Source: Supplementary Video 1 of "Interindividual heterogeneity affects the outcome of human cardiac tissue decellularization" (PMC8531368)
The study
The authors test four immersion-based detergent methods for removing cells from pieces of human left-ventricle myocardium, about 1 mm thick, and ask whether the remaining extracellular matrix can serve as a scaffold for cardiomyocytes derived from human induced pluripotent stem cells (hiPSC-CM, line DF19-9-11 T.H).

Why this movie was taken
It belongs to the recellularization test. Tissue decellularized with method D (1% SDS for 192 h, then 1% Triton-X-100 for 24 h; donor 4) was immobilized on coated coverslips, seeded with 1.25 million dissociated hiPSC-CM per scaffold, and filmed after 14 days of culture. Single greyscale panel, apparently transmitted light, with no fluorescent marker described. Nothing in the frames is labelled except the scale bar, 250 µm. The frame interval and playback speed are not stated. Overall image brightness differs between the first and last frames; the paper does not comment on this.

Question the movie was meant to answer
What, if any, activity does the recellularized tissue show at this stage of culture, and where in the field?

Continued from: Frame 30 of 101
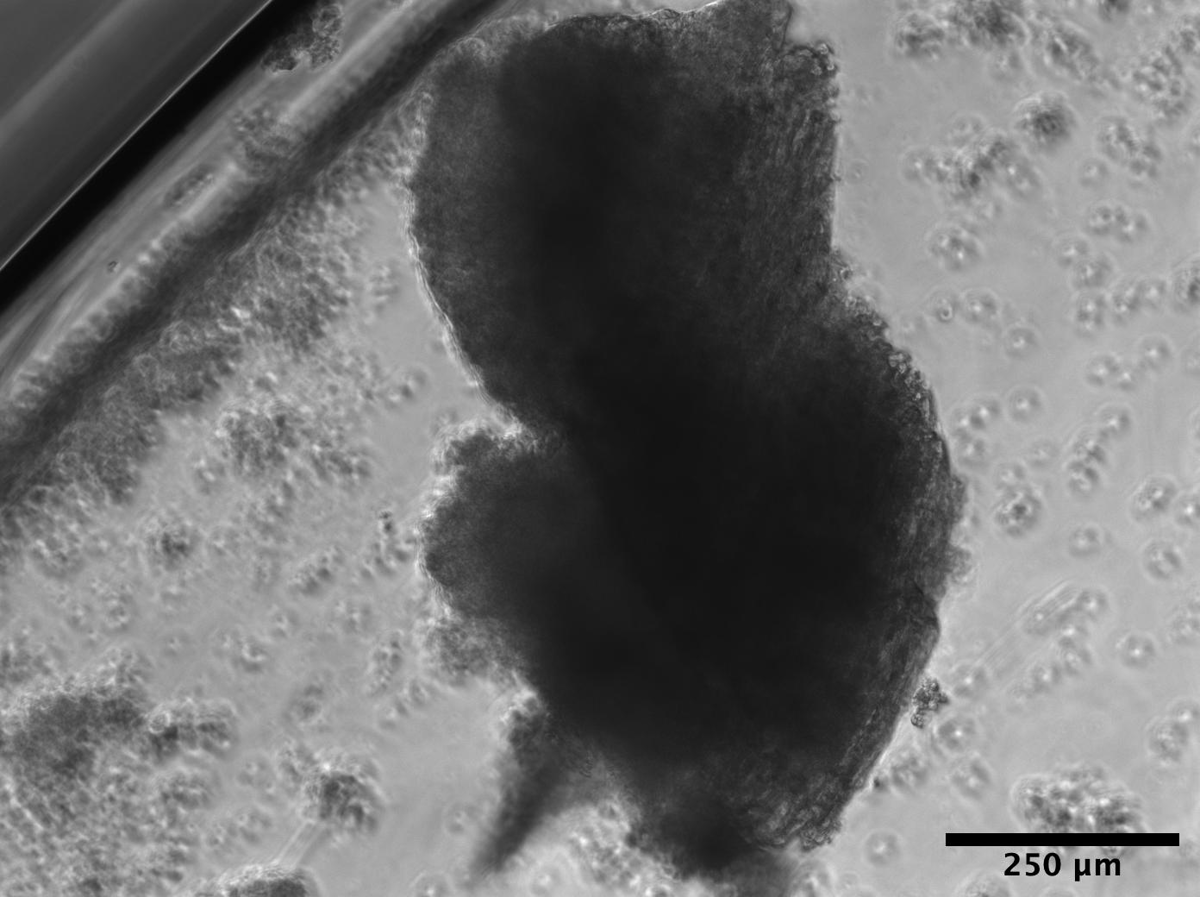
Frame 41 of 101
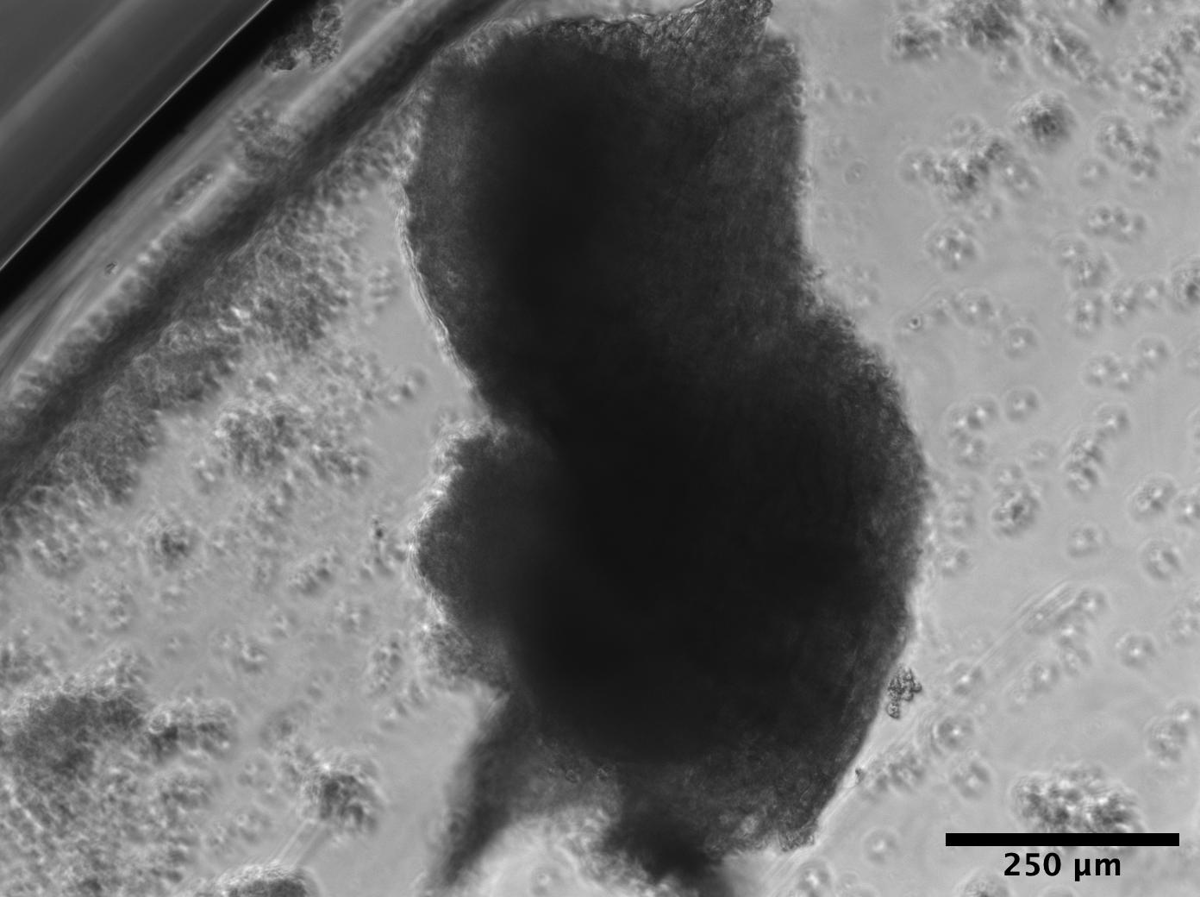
The recellularized tissue finishes relaxing, rests, and contracts a third time, the first evidence that its beating is regular. The free flank recoils about another 10–18 µm, nearly all of it in the first half of the interval, then stays almost still. Within the last two frame steps it jumps inward by roughly 45–58 µm with its attached clump, about the full excursion of the earlier beats, so this frame is close to peak contraction.

The two intervals between strokes are both 16 frames to within a fraction of a frame. Such spacing suits one dominant pacemaker among coupled hiPSC-CM. In these cells, calcium released from the sarcoplasmic reticulum can drive a depolarizing sodium–calcium exchange current that helps trigger the next action potential, alongside membrane pacemaker currents (PMC5808345). The resting matrix would not reveal that build-up, since force develops only after the large calcium release. The stalk swings and the flank blurs as before, while the opposite margin moves only about 10–17 µm. The repeated pattern suggests the same population pulling against the same attachments, though the active cells remain hidden.

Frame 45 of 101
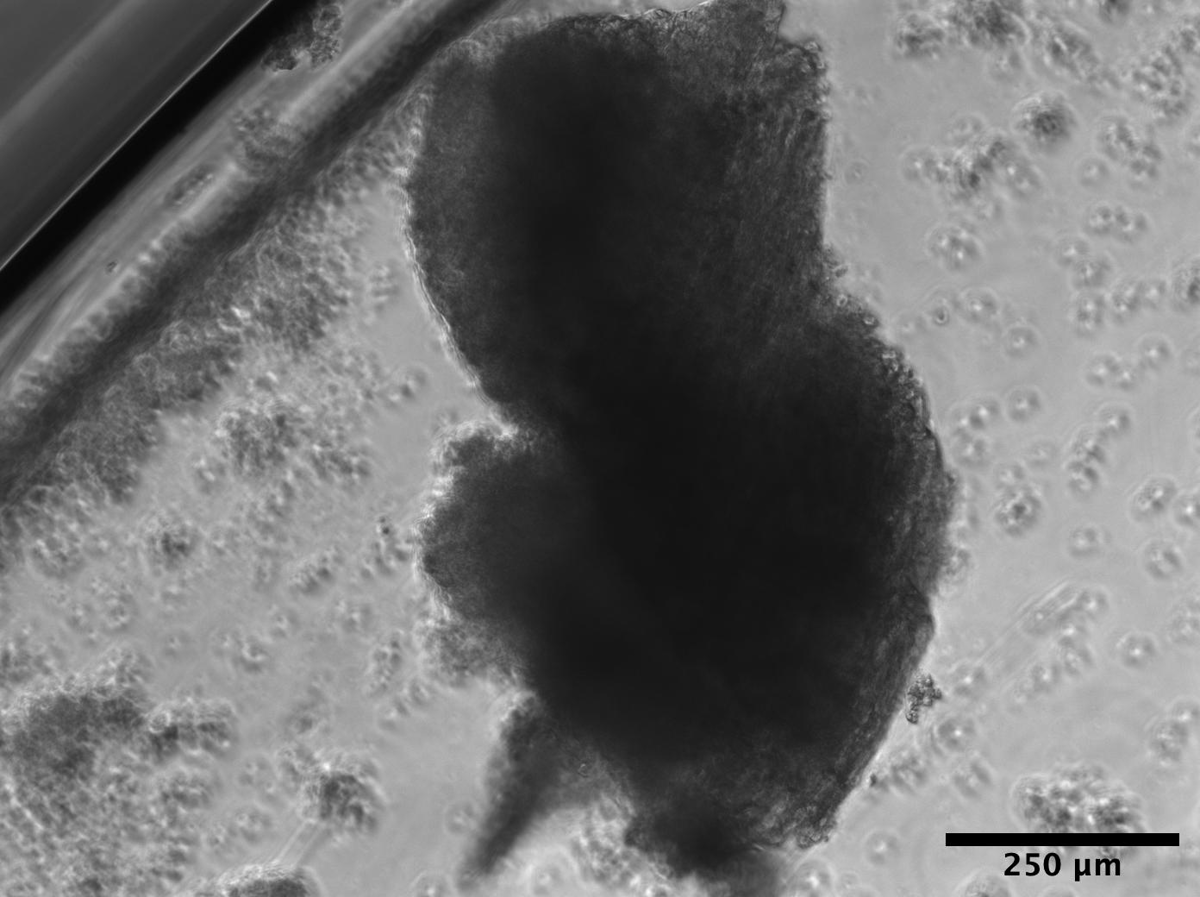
The recellularized tissue holds its third contraction and then begins to relax, confirming that the previous frame was close to peak. The free flank stays within a few micrometres of peak for two frame steps, then recoils about 10–16 µm in each of the last two. This leaves it some 20–28 µm short of rest, so relaxation is barely half done. Its strands regain sharpness and the stalk swings back, while the opposite margin moves only about 2–9 µm.

The hold again suggests that crossbridges keep cycling until the hiPSC-CM have cleared enough calcium for force to fall and the stretched matrix to recoil. A third twitch of similar shape suggests that excitation and calcium handling are reproducible from beat to beat.

Most loose cells stay put, but a tiny body beside the flank's waist travels outward almost as far as the tissue. It is probably tethered by matrix or carried by local fluid, so its motion does not show that it contracts.

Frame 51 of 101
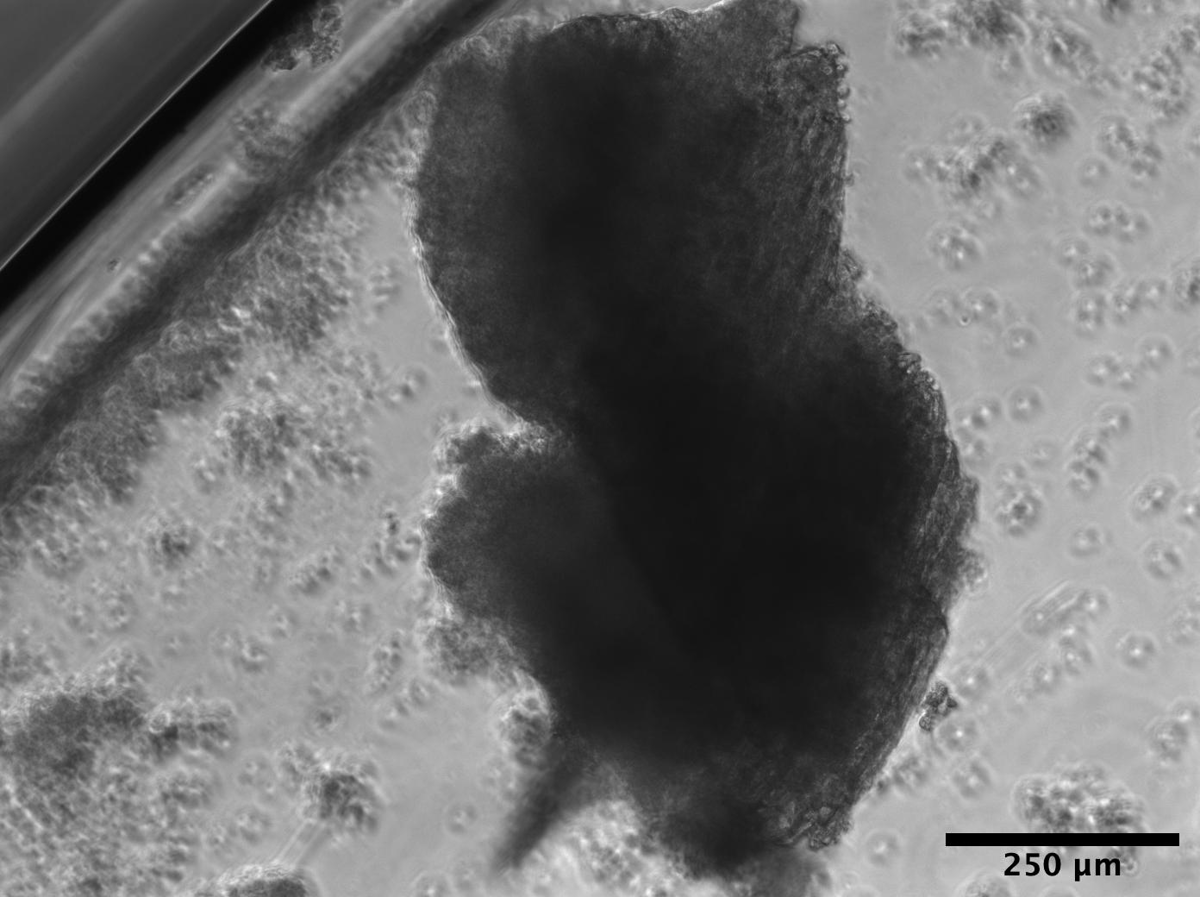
The recellularized tissue completes its third relaxation and settles toward rest, without a premature beat. The free flank recoils about another 16–25 µm, roughly four fifths of it in the first three frame steps, and then creeps by only about 2 µm per step, slowing further. The attached clump follows and the stalk swings farther outward, while the opposite margin moves only about 5–8 µm, as after the earlier beats.

The fast part fits crossbridges detaching as calcium is cleared from the hiPSC-CM. The slow tail could be the last calcium leaving the cells, or viscous drag within the collagen matrix; motion alone cannot separate them. The matrix probably acts as a return spring, re-lengthening the cells for the next stroke.

The tiny body at the flank's waist also keeps travelling outward with the tissue, supporting tethering or local flow. If one pacemaker dominates, the next stroke should come about 16 frames after the third, still several frames away.

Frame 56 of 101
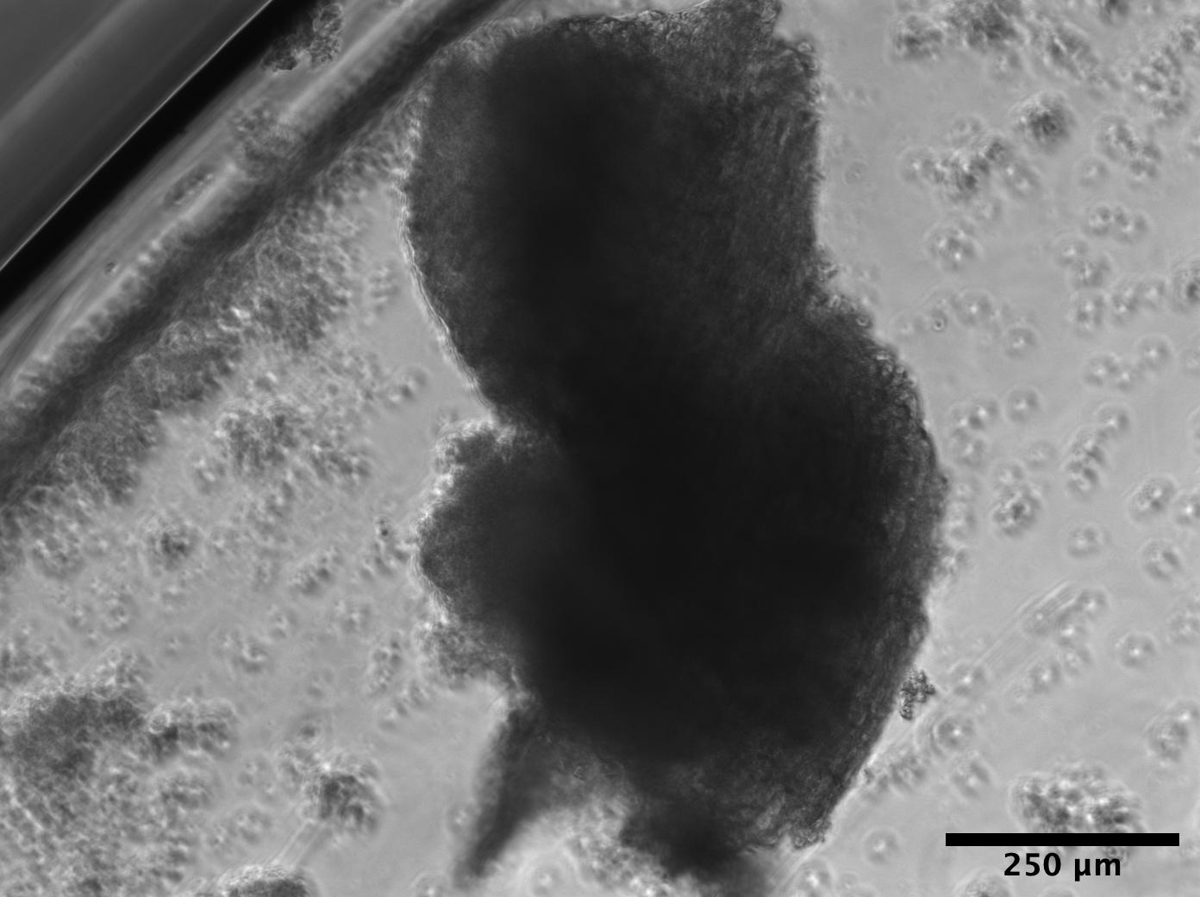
The recellularized tissue fires its fourth twitch on the predicted schedule, strengthening the case for a regular rhythm. The free flank stays almost still until the last frame step, then jumps inward by roughly 25–35 µm, carrying its attached clump about 25 µm. The stroke comes about 16 frames after the third, so successive intervals are nearly equal. This suits one dominant pacemaker whose action potential spreads quickly through coupled hiPSC-CM, although near-simultaneous motion cannot locate it.

The jump is smaller than the full excursion of earlier beats, so calcium is probably still recruiting crossbridges and shortening is incomplete. The opposite margins of both lobes move about 7–13 µm the same way, so part of the stroke carries or tilts the whole body while the rest narrows each lobe by 4–6%. The tiny body at the flank's waist now reverses and travels inward with the tissue, again fitting tethering or local flow, while most loose cells stay put.

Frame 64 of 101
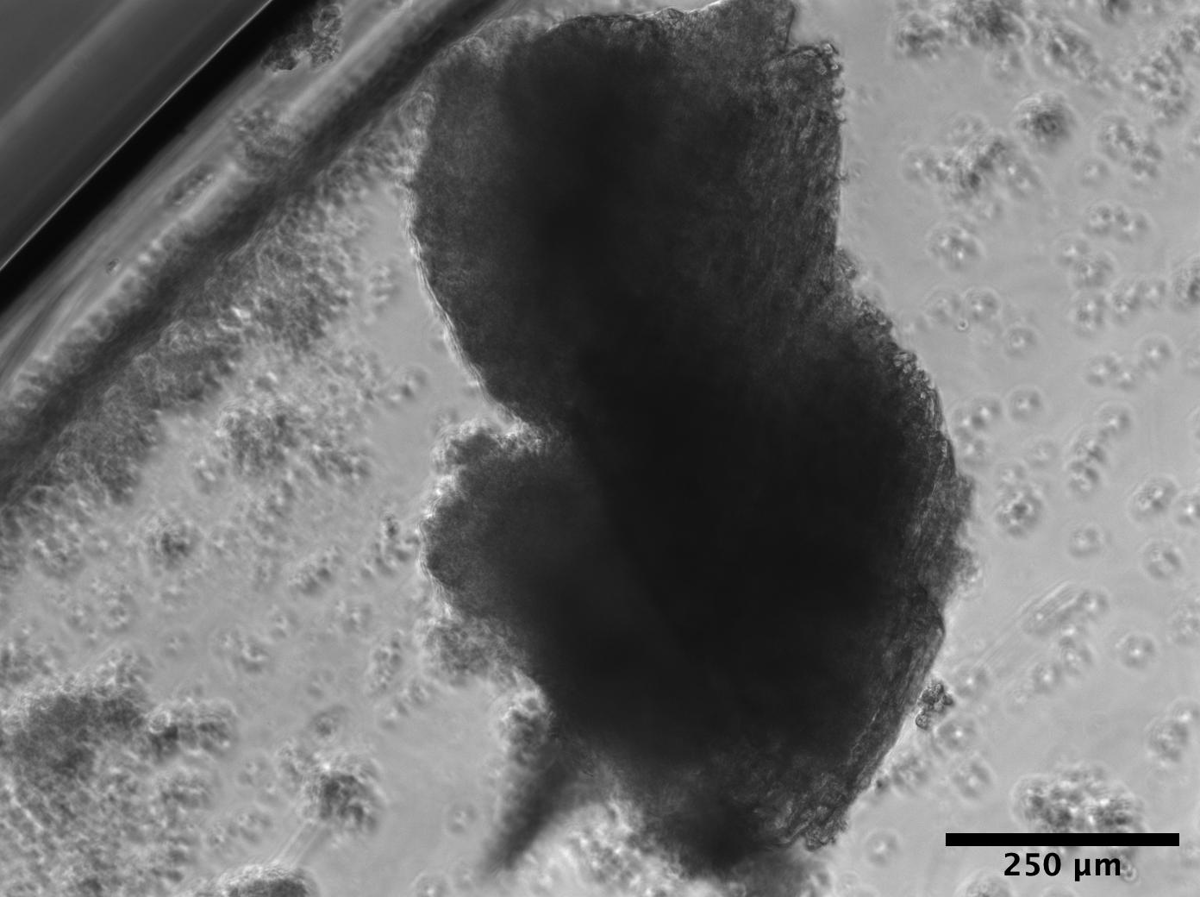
The recellularized tissue reaches the peak of its fourth twitch and then relaxes most of the way to rest. The free flank moves another 17–23 µm inward in the first frame step, with the attached clump about 15 µm, confirming that force was still rising in the previous note. They hold for about two frame steps, then recoil roughly 40–47 µm over the next five, slowing at the end. The flank finishes about 20–27 µm outside its previous position, 4–10 µm short of rest.

As in earlier beats, shortening takes about two to three frames and lengthening at least five. In the hiPSC-CM, this would reflect quick calcium release followed by slower calcium clearance, crossbridge detachment and matrix recoil. Contraction plus most of relaxation fills roughly half the beat interval, leaving the elastic matrix time to re-lengthen the cells. Four similar twitches show no evident weakening so far.

The opposite margin moves only about 5–9 µm net while the stalk swings back, again consistent with tighter anchorage there and some tilting of the body.

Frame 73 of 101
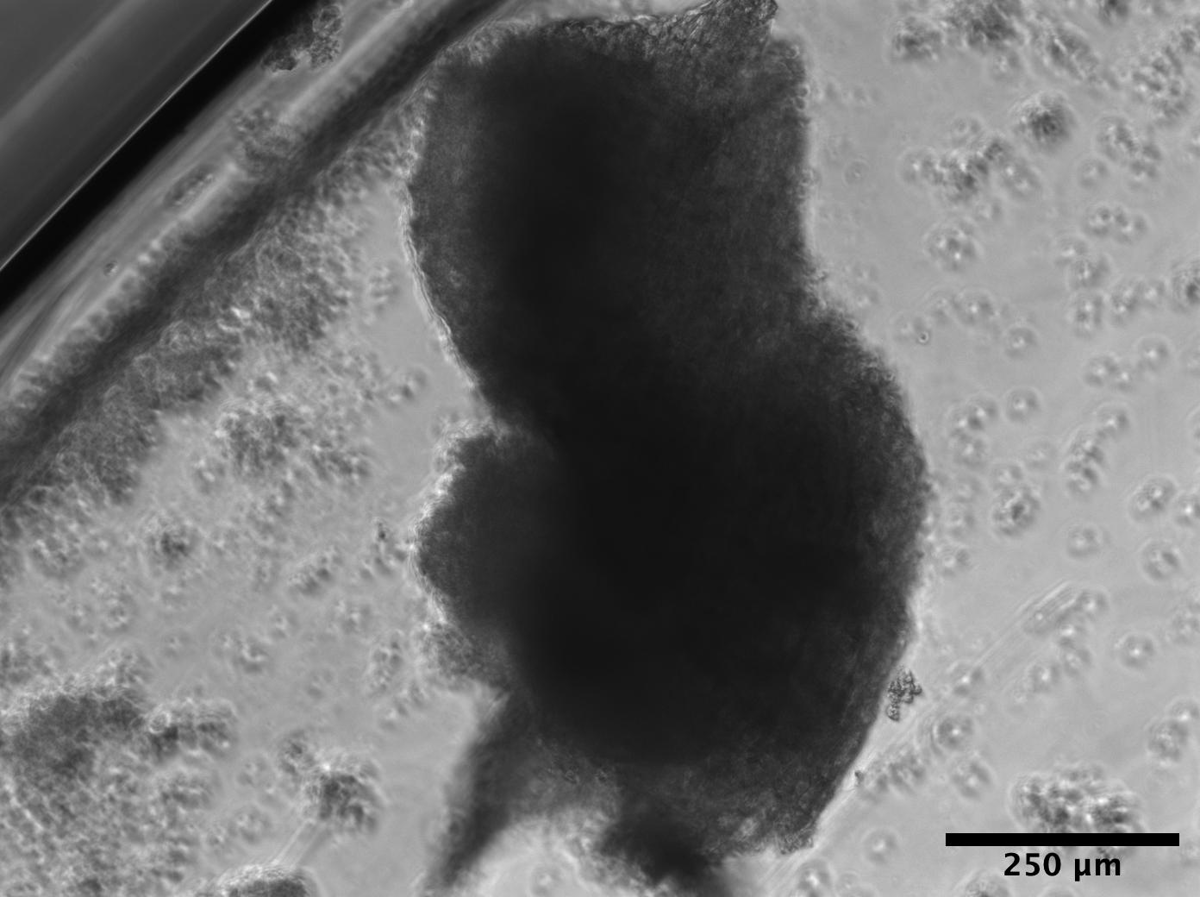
The recellularized tissue fires its fifth twitch on schedule, about 16 frames after the fourth. The free flank first creeps outward by 4–10 µm and comes almost to rest, so relaxation was essentially complete before the next activation. Within the last two frame steps it jumps inward by about 43–57 µm, matching earlier full excursions, so the tissue is near peak contraction.

A steady interval and undiminished stroke suggest that one pacemaker still drives much the same coupled hiPSC-CM. Their sarcoplasmic reticulum probably refills well enough during each rest to support an equal calcium release.

Both lobes narrow by roughly 7–9% as their opposite margins move only 6–15 µm, consistent with active shortening, although tilt contributes. The stalk swings about 75 µm, and the flank's strands blur while cell-like outlines sharpen along the upper margin, so the body rotates as it contracts. Those outlines support cell coverage there, but do not identify the cells generating force.

A loose clump floating beyond the stalk, clear of the tissue, is swept about 45 µm the same way in these two steps. The stroke therefore pushes nearby medium, which makes local flow the likelier carrier of the tiny body at the waist.

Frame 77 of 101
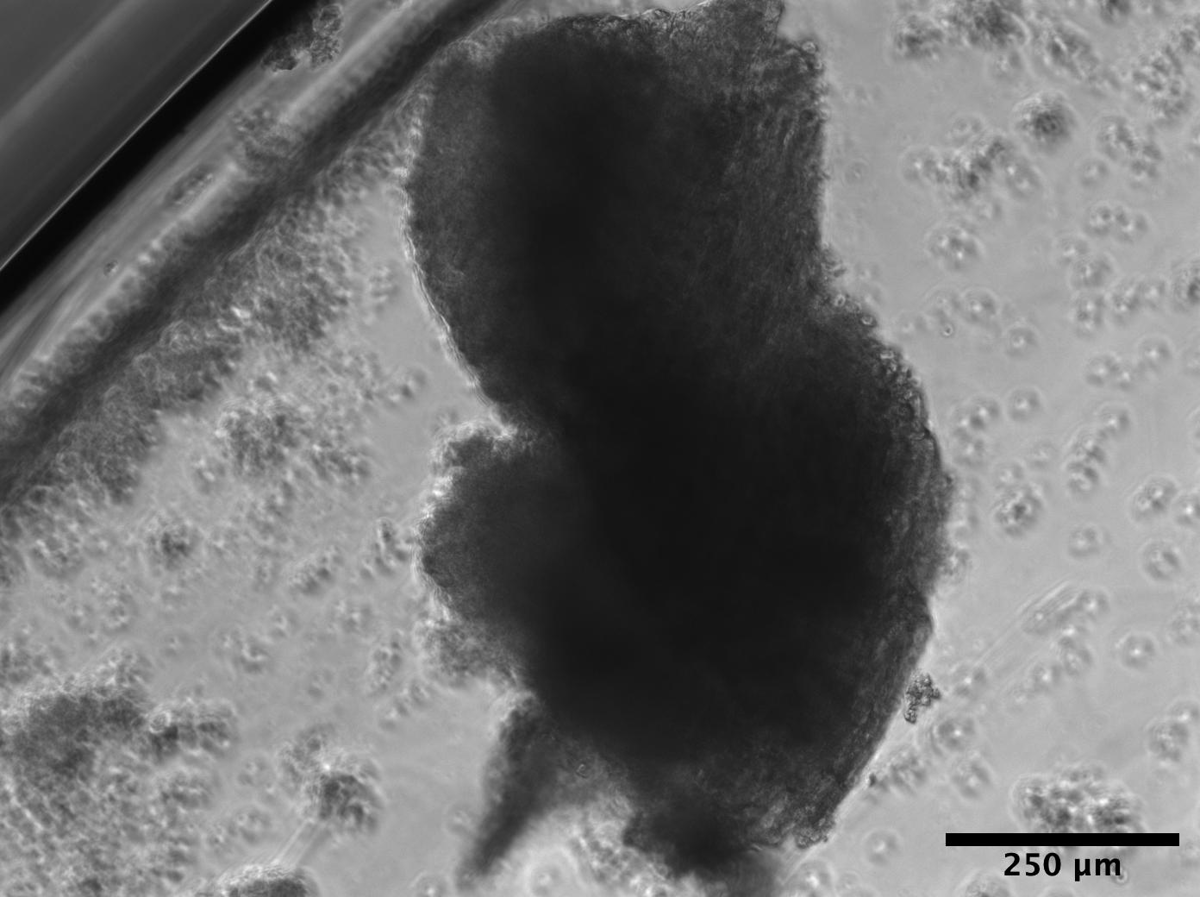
The recellularized tissue holds its fifth contraction and then begins to relax, repeating the sequence of the third beat. The free flank creeps another 2–6 µm inward and stays near peak for about two frame steps, then recoils roughly 10 µm and 15 µm in the next two. That leaves it about 20–30 µm short of rest, so force is falling but relaxation is unfinished.

The lobes re-widen by about 3–5% while their opposite margins move only a few micrometres, so the body is lengthening across its width as well as untilting. The hiPSC-CM have probably cleared enough calcium for crossbridges to detach, letting the stretched matrix pull them back out. The similar hold and recoil suggest that calcium handling has not noticeably slowed by the fifth beat.

As the flank untilts, its aligned strands sharpen again; they are far too coarse to be sarcomeres, and probably mark matrix fibres or cells aligned along them. The stalk swings back about 35 µm.

